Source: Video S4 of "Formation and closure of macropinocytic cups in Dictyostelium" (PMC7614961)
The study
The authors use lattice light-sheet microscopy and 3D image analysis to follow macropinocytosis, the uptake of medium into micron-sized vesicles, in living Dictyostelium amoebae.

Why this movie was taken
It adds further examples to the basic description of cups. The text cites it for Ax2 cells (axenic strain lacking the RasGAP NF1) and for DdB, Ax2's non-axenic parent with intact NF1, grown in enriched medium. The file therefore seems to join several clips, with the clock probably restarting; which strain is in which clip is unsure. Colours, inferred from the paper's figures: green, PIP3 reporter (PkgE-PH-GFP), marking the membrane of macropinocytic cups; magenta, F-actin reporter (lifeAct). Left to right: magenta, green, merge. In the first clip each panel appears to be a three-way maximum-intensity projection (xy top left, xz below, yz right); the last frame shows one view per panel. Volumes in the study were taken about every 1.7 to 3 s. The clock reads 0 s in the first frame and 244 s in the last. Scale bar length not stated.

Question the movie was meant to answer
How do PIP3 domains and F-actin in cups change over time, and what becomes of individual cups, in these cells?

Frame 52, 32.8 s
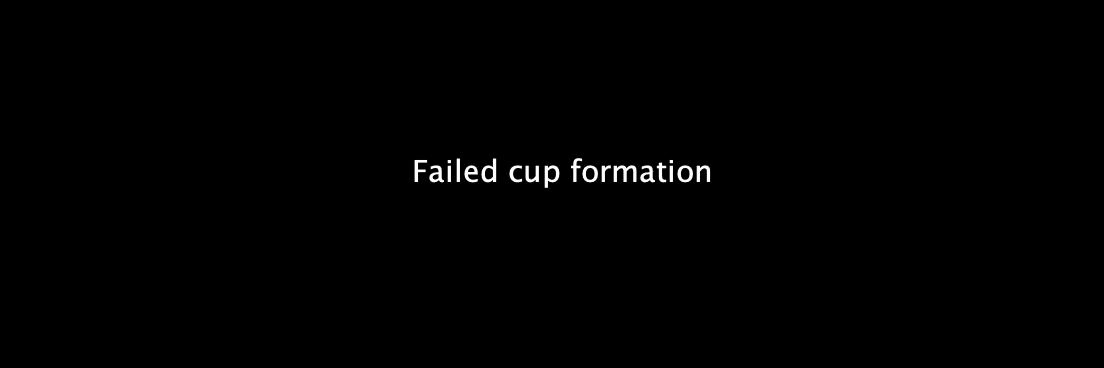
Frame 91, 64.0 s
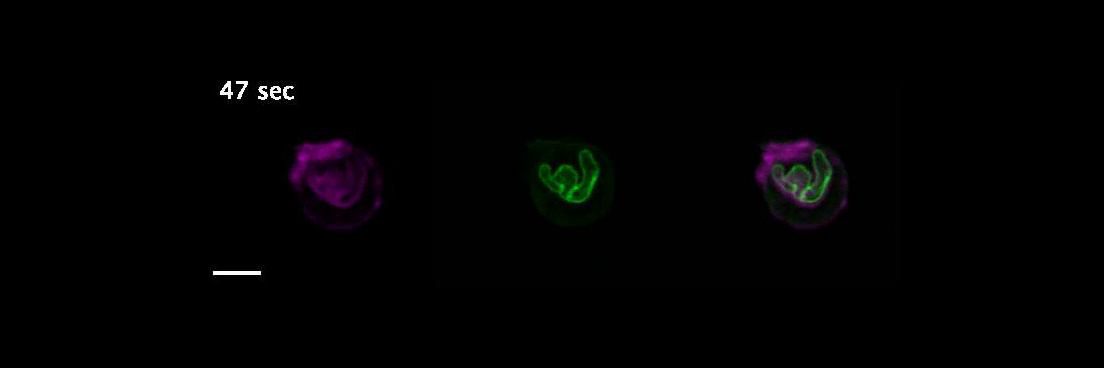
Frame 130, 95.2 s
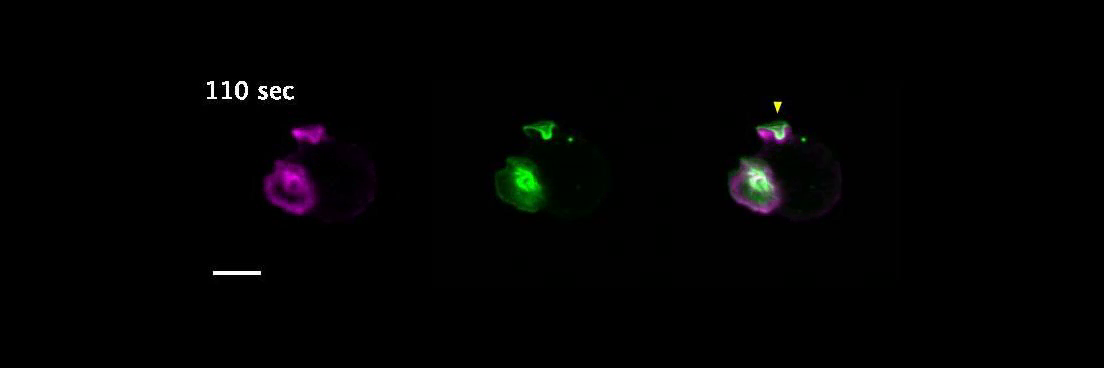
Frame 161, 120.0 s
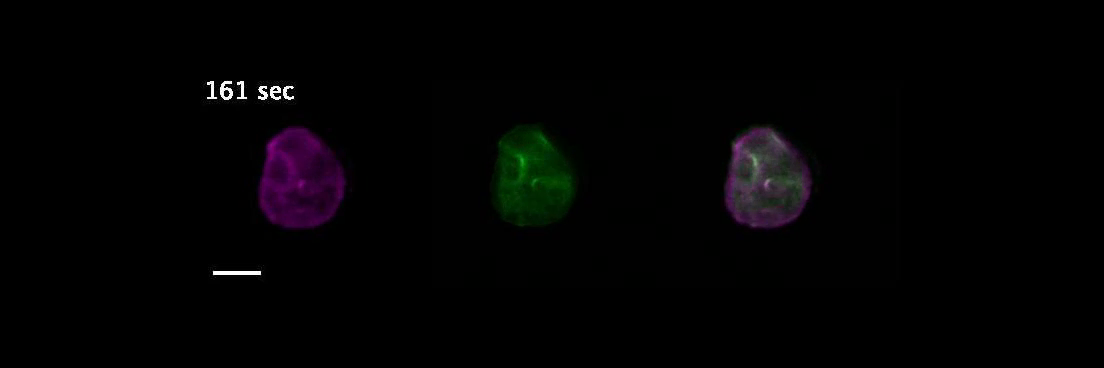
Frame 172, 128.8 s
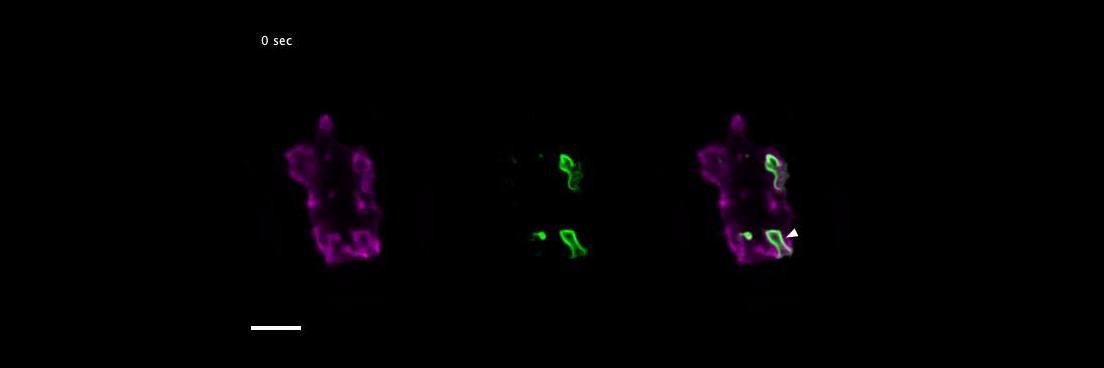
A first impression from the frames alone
Twice in one cell, the smaller PIP3 domain dies while the larger one gains, and the second loss comes as the larger domain spreads up to the loser. Seen: the strip at one end loses PIP3 by about 14-26 s while the other cup's outline brightens. Later the marked cup flattens and loses PIP3 at about 119-135 s while the neighbouring domain spreads. At 128 s a straight ridge with both reporters runs along the larger domain's edge toward the failing cup's base. In both failures PIP3 goes before actin. Inference: this looks like winner-takes-all competition. The second case also allows a local effect of the arriving edge, such as a refractory zone, membrane tension or stealing of membrane, and not only a limited cell-wide pool. Redistribution of limited reporter could mimic the brightness changes, but would not by itself explain the flattening. Two events in one cell.

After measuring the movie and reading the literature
Small feeding cup fades beside a spreading neighbour
In one amoeba two drinking cups lost their signalling lipid before their actin, one as a larger neighbour spread up to it; counting a second cell, the loser was the smaller domain in 3 of 4 losses but the largest in the fourth, so whether cups compete is untested.

The test that would decide this, many two-cup cells in raw 3D with local perturbation, cannot be run here, so the cause stays untested.

Dictyostelium cells drink by raising cups around patches of the lipid PIP3. In the 'Failed cup formation' clip the first reader saw the smaller patch die twice while the larger gained, and inferred competition.

Both losses are real (2 of 2). The strip loses half its PIP3 by 13 s and all by 20 s, while its actin rises to 11 s and is half gone at 23 s. The arrowed cup peaks at 114 s and is at a tenth by 135-140 s; its actin holds to 133 s and is gone at 149 s. PIP3 before actin is what the paper states for failed cups.

The paired gain holds in 1 of 2. In event 1 the other cup is flat while the strip dies (201k to 199k) and brightens afterwards as it closes. In event 2 both domains first grow together; the small cup starts to fall at 114-119 s as the projected gap closes. But it had grown at a gap of 1.2-1.4 um at 72-80 s, and at a high threshold the larger domain barely spreads at 114-123 s.

Reporter sharing confounds brightness. Free reporter in the cell body is nearly gone by 101 s; total green is then roughly constant. The median ratio of small to large holds at 0.78-0.92 to 130 s, which fits dilution, but the ratio of their brightest pixels already falls from 0.93 to 0.62 by 127 s, which does not. After 130 s the small cup falls on its own.

Video S1 adds two losses in one cell. The smallest of four domains fades while others grow; then the largest of three (161k against 114k and 112k) dies while one survivor grows and the other dips before rising. So the loser was smaller in 3 of 4 losses and largest in 1; a neighbour's edge arrived in 1 of 4. By eye, small cups close beside a larger lobed one in DdB and two comparable cups close together in S2. S5 was viewed without measurement and S3 not examined.

Figure S1C prints event 2 with the spreading neighbour in view; text and legend describe only the failure. Saito and Sawai's simulation already has coexisting cups vanish because a conserved factor is shared. What is left is one coincidence of a cup's decline with an approaching edge. I judge this ordinary cup failure, with reporter sharing; a tendency for smaller domains to lose is neither shown nor excluded in two cells.

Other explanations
(1) Cell-wide competition favouring the larger domain, about 20%: for, 3 of 4 losers were smaller, and a mass-conserved model predicts such losses; against, 1 of 4 was the largest (S1, 161k vs 114k and 112k), small and large grew together for about 30-40 s, event-1 cup flat during the strip's loss, and by eye 2 arrowed small DdB cups closed at the lip beside a larger lobed one and 2 comparable S2 cups closed together. (2) Local effect of the arriving edge, about 10%: for, gap 3.0->0.2 um at 102-123 s with decline from 114-119 s; against, 1 of 4 losses only, the small cup grew at a gap of about 1.2-1.4 um at 72-80 s, gap depends on threshold and projection. (3) Projection geometry as the full explanation, about 5%: the strip turns from edge-on to face-on, but its actin integral rose 17% while PIP3 fell by half. (4) Bleaching or global display fading, under 5%: total green is flat in event 2.

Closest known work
PMC8560551 (Saito and Sawai 2021, opened at passages): mass-conserved simulation in which, with several cups, 'some cups closed successfully, while others shrunk and vanished', explained by 'effective reduction of a_t available per cup'. Same idea of shared-pool failure; it is simulation, and the passages read have no edge-arrival effect. PMC7614961 (source, opened): failure, PIP3-then-actin, and event 2 itself in Figure S1C. PMC5154761 (opened by keyword): cup splitting and abortive fragmentation; no competition in passages read. PMC7616836 (opened by keyword) and PMC6432713 (opened by keyword): no domain competition found. PMC4289068 (abstract only): mutual annihilation of circular dorsal ruffle waves. Left as new: only the coincidence, in one event, of decline with an approaching domain edge.

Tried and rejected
Event 1 as transfer from strip to cup: rejected, cup flat (201k->199k) while strip falls 64k->13k. A strict size rule: has 1 exception in 4, so not established, and with 2 cells not excluded as a tendency. Pure dilution for event 2: not sufficient; the median ratio supports it to 130 s, the bright-pixel ratio does not. In S1 the surviving cups did not both gain steadily during the largest one's loss: right 107k->153k (223-248 s), left 118k->96k (223-237 s) then 132k. Integrated actin in the small-cup window was unusable (peaked at 86 s); mean actin in an actin-plus-green mask used. Automatic scale-bar detection failed. S2 and DdB coexistence judged by eye only.

